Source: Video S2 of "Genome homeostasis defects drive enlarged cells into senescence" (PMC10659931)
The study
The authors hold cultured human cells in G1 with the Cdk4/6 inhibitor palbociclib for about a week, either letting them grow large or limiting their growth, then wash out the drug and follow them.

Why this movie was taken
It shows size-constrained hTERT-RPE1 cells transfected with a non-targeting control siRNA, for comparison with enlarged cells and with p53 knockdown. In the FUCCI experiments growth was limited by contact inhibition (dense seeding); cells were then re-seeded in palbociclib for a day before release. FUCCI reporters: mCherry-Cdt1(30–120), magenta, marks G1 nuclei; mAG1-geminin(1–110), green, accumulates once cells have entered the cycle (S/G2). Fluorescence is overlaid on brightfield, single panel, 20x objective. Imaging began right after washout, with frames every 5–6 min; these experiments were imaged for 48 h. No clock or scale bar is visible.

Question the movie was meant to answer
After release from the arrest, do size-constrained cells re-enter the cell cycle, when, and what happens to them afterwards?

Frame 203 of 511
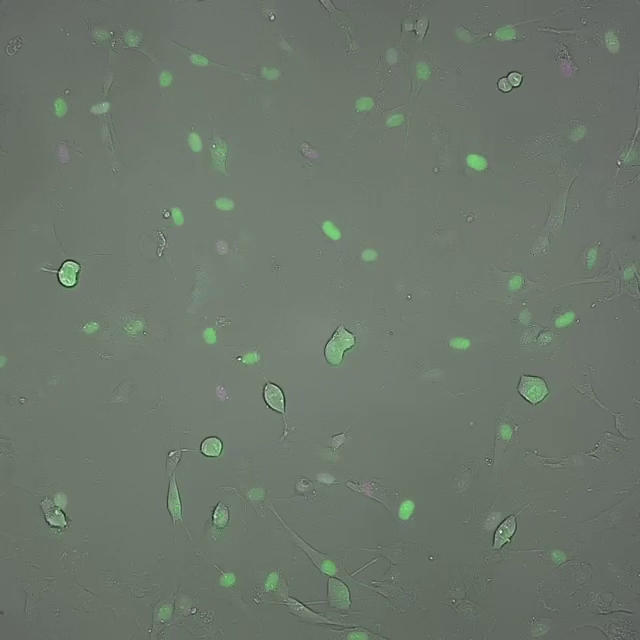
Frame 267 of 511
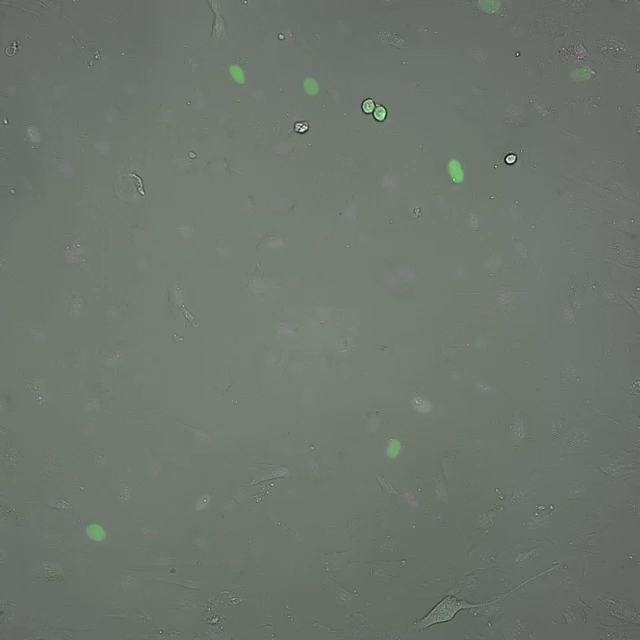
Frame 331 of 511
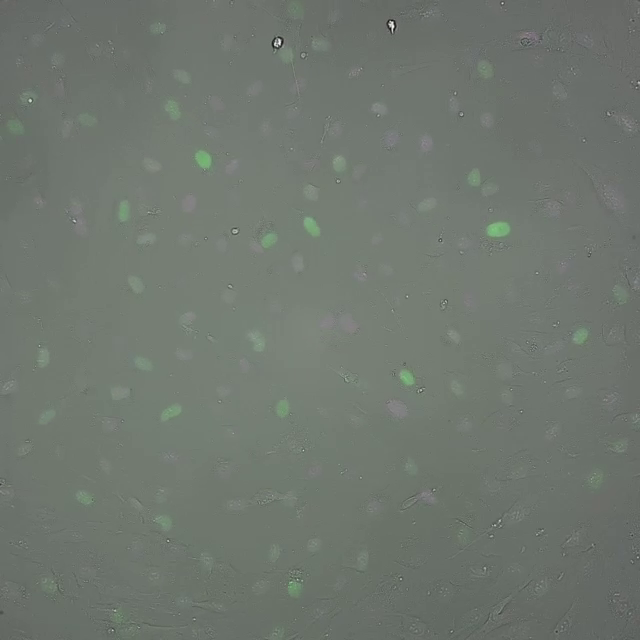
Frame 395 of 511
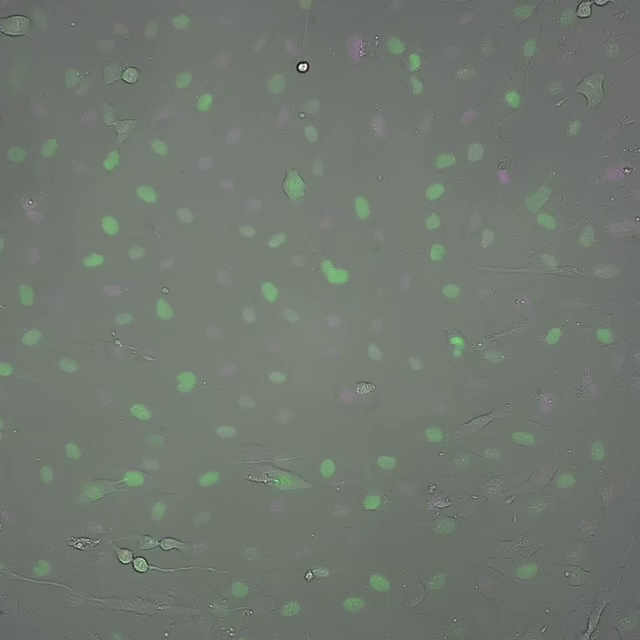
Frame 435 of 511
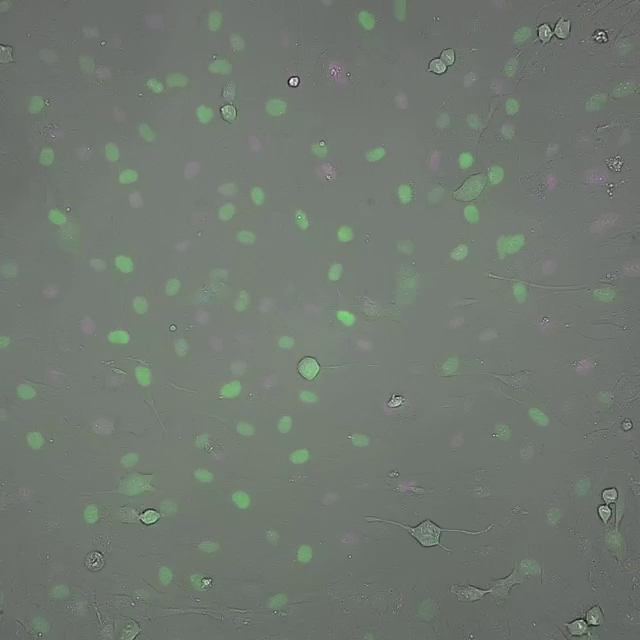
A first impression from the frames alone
A touching pair of nuclei builds up Cdt1 reporter and never gains geminin while its neighbours start a second cycle. Seen: two nuclei stay in contact for about 12 h in a motile culture. They build up more Cdt1 reporter than nearby pale newborn nuclei and show no clear geminin, even after many neighbours turn geminin-positive (frames 307-395). An earlier note found this reporter barely detectable at about 19 h, so the pair probably returned to G1 rather than never leaving it. Inference: lasting contact suggests one binucleate cell formed by failed cytokinesis in the first wave, now held in G1. Known: failed cytokinesis in p53-competent, non-transformed cells can trigger LATS- or PIDDosome-dependent p53 arrest. Two sister cells that both stopped cycling would look similar. This may be a second route to loss of proliferation, in a population that was kept small.

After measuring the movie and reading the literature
Touching nuclei stay in G1, probably after mitosis
In one film of cells kept small, one pair of touching nuclei, probably the products of one slowish division, stayed in the resting phase while many neighbours began another cycle; the film cannot show whether they share one cell or why they stopped.

What cannot be shown comes first. The movie has no membrane, p53 or p21 signal, so it cannot decide between one binucleate cell and two sisters, nor name a cause. This is one pair in one movie, assigned by file order.

The observation itself is right. Two touching Cdt1-positive nuclei travel together and brighten roughly three- to fourfold between frames 182-214 and 300-360. They show no geminin until other bodies overlap them, while the same measure finds 66 green objects elsewhere at frame 395. A magenta patch persists from about frame 182 to 508, though the two nuclei are separately clear only to about frame 360. The pair is not unique in reporter level, and many other nuclei are also non-green at frame 395, so lasting arrest is not proved.

Back-tracking adds something. The pair emerges where a geminin-positive cell lost its nuclear boundary at frame 141-142 and furrowed at 153, 55-72 min depending on frame interval. A furrow and two bodies are seen, and no regression, which speaks against simple furrow failure. The link from these daughters to the pair runs through frames where the reporter is barely visible and one daughter is lost, so it is an inference. A shared halo and long contact favour one cell; cleavage and a gap at frames 315-333 favour two.

Binucleation is not needed. RPE1-FUCCI cells spending over 60 min in mitosis arrest in the next G1 in 75% of cases, but only 19% at 50-59 min, and our estimate straddles that boundary. Three divisions read by eye were faster, yet the duration lies within the spread the paper plots for size-constrained cells. Cytokinesis failure can also activate p53 in RPE1.

Other irregular events occur in this movie: one cell rounds for about 20 frames and re-spreads without visible cleavage, and one nucleus goes from green to magenta without mitosis. In the nominal p53-knockdown movie a fragmented nucleus stays magenta to the end, a single case against assuming p53 is required.

The paper plots about 3% mitotic failure in size-constrained cells (Fig 2G), though its text ties these phenotypes to enlarged cells. Fig S2 was not viewed. What is left as new is one example of known biology, of low interest without counts.

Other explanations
1. One binucleate cell, by late regression or abscission failure (about 40%). For: 17 h of resolved contact, joint movement, a shared dark halo. Against: a furrow and two bodies are seen; no regression is seen.
2. Two separate sisters, both in G1 (about 35-40%). For: cleavage at 153-155, gap at 315-333. Against: most other close track pairs part.
3. Nuclei that never left G1 (about 10%). Against: no bright magenta nucleus at the site in frames 144-180. Not excluded, because the patch is too dim to follow continuously.
4. Unrelated cells in chance contact, or a tracking error (about 7%).
5. G2 slippage of a bilobed nucleus (about 5%). A single nucleus at about (425,410) goes green to magenta without mitosis, but the pair is two nuclei.
6. Long but unfinished G1, not arrest: many nuclei are still non-green at frame 395. The movie ends, so permanence is untested.
7. Compression artefact: excluded for the pair after about frame 240 only.

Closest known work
Nearest opened paper: PMC11821534 (passages). Same: RPE1-FUCCI, spontaneous slow mitosis followed by next-G1 arrest, p53-dependent. Differs: no palbociclib arrest, no lasting contact. Left as new: only a single example after release of a size-constrained culture.
PMC5287111 (passages): cytokinesis failure activates PIDDosome-caspase-2-p53, also in RPE1; drug-induced.
PMC10659931 (source, passages and figures): binucleates and p53-limited re-entry in enlarged cells.
PMC8922273 (passages): RPE1-FUCCI fates after CDK4/6 inhibitor washout; abstract reports p53-dependent withdrawal and missegregation.
Not opened, abstracts only: PMC554097 (questions a tetraploidy checkpoint in G1), PMC12316910 (G2 damage gives tetraploid G1-arrested cells), PMC4946878 (53BP1-USP28, prolonged mitosis).

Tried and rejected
Chroma mapping through frames 157-181: swamped by compression blocks; texture maps helped but did not resolve both daughters. Peak separation failed in about a third of frames; dips over 1 and separations over 25 px are mis-picked peaks. Automated tracking: about 270 points per frame, over-segmented. Uniqueness of the pair's reporter level: rejected. Furrow failure as directly seen: rejected, a furrow forms. The later fate of the uncleaved cell of frames 176-197, possibly the pair near (62,252), was not traced, so it neither supports nor refutes post-mitotic arrest.

